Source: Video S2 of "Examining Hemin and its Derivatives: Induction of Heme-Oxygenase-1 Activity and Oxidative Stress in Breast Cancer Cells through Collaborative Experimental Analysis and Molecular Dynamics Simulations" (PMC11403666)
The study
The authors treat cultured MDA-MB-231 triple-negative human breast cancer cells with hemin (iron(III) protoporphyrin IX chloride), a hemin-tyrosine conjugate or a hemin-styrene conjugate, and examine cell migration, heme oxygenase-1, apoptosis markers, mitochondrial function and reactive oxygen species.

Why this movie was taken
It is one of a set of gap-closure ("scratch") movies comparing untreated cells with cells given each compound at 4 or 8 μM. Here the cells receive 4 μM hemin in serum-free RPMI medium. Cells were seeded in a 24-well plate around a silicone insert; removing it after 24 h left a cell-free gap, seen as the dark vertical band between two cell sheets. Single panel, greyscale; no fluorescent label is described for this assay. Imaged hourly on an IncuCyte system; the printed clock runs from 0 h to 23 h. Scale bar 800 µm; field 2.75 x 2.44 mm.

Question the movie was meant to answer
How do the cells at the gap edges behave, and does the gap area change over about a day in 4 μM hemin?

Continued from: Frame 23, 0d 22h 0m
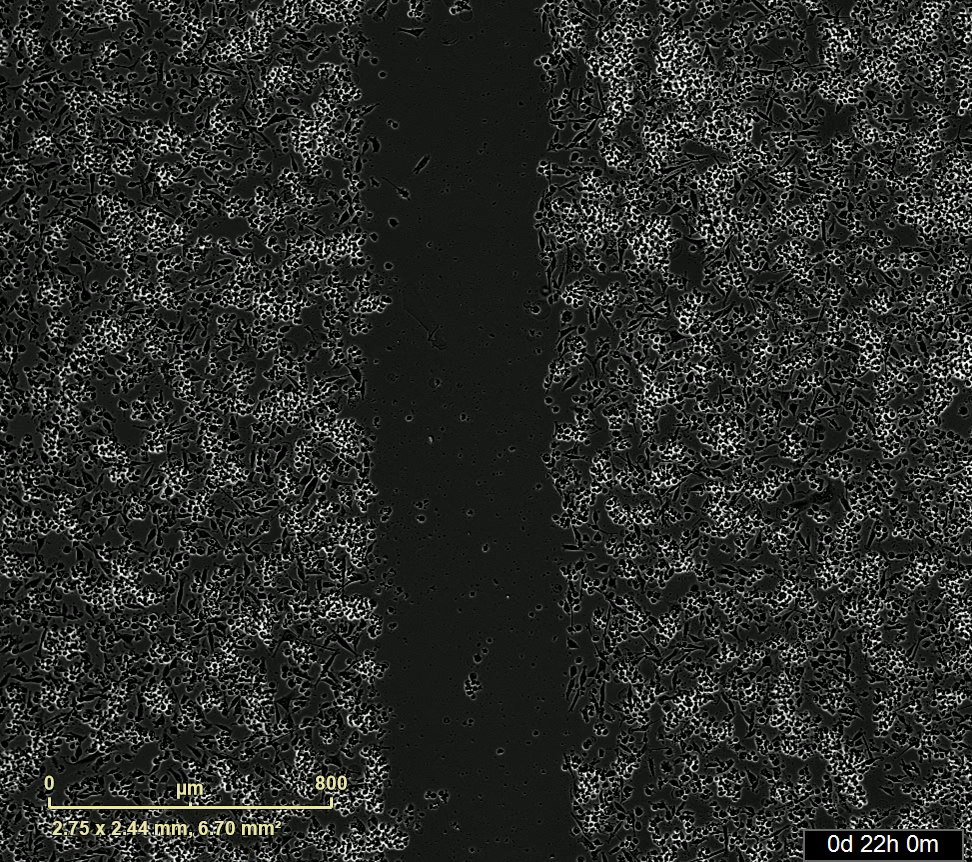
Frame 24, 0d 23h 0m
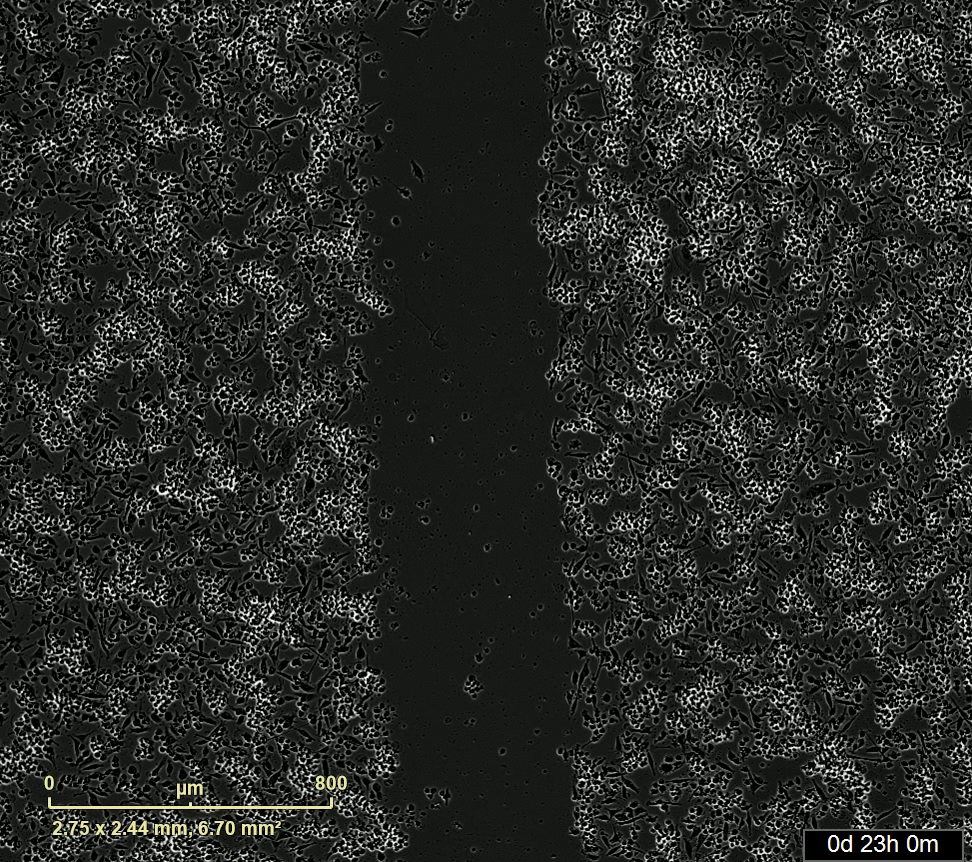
The cells end the movie still motile but without bridging the gap, which is about 460–505 µm across. Its mean width, near 490 µm, compares with about 570 µm at time zero, a narrowing of roughly 14% that comes from the right front; the last hour adds nothing measurable.

In that hour the right sheet again reshuffles internally. Spread cells enter part of the patch beside a large rounded cluster while bare space opens just above it, and another pocket opens behind the upper front. A few slender cells still lie along the lower right margin, which does not advance. On the left, the finger keeps its reach, and the cell trailing a long process stays nearly in place. The spindle cell higher in the gap broadens and turns with only a slight shift, so it is adhering rather than travelling.

Motility therefore persists at 23 hours, but sustained outward migration does not. Whether hemin, serum deprivation or weak adhesion causes this requires the untreated control.

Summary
MDA-MB-231 cells crawl mostly as loosely coupled individuals, so a gap closes only if edge cells keep protruding outward and gripping the substrate. At 0 h most cells were rounded. By 3–6 h they had gathered into clusters with bare patches between them, and more had become spindle-shaped. From then until 23 h clusters and patches kept exchanging places, so the cells stayed motile.

The two fronts behaved differently. By 23 h the right front had advanced roughly 130 µm along its middle and lower stretches and 50–95 µm higher up, where much of the gain came early as loose cells just ahead spread and joined it. The left front gained almost nothing at its top and slipped back 30–50 µm lower down. Narrowing was gradual and had nearly levelled off by 16 h. Edge cells repeatedly stretched along the right margin (12, 16, 20 and 21 h), and spindle cells ahead of the upper left front recruited few followers. Persistent outward migration, rather than motility itself, was probably limiting.

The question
The movie partly answers it. The gap narrows but does not close: its mean width falls from about 570 µm at 0 h to about 490 µm at 23 h, so its area shrinks by roughly 14%, or nearer 9% if stragglers just ahead of the sheets at 0 h are counted as edge. The net gain is all on the right.

In the untreated movie from the same study the gap also stays open, narrowing from about 400 to 300 µm, or 26%. The absolute narrowing is similar (about 80 µm with hemin, 100 µm untreated), and the larger percentage comes largely from the narrower starting gap. Untreated cells also form clusters and bare patches, at least as strongly, and line up along their margins, so those features are not specific to hemin. Any slowing by 4 µM hemin is therefore small in this pair of wells, and one well each cannot establish it. Matched starting gaps and replicate wells are needed.

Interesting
First, the right front changes from slanted to nearly straight, then almost stops, with cells lying along it. Untreated margins also become straight and lined with slender cells. Cells may have refilled a depleted strip up to the old insert boundary, where residue or a missing matrix coating halts them, whether or not hemin is present. Confidence is moderate. Image the insert's footprint before removal, and compare matrix-recoated gaps.

Second, rounded clusters dissolve and re-form for 23 h beside well-spread cells, with or without hemin. This could be reversible adhesion, with cells alternating between spread and rounded states, or loose cells shifting over a spread layer. The turnover is clear; the mechanism is uncertain. Track sparsely labelled nuclei at 5-minute intervals, with a viability dye and focal-adhesion imaging.

Third, cells refill internal patches and bordered recesses (partly, in the left recess at 20–22 h) more readily than they enter the open gap. Contact with neighbours or secreted matrix may support migration when serum is absent. Confidence is low. Compare patch filling with and without serum, hemin or conditioned medium.

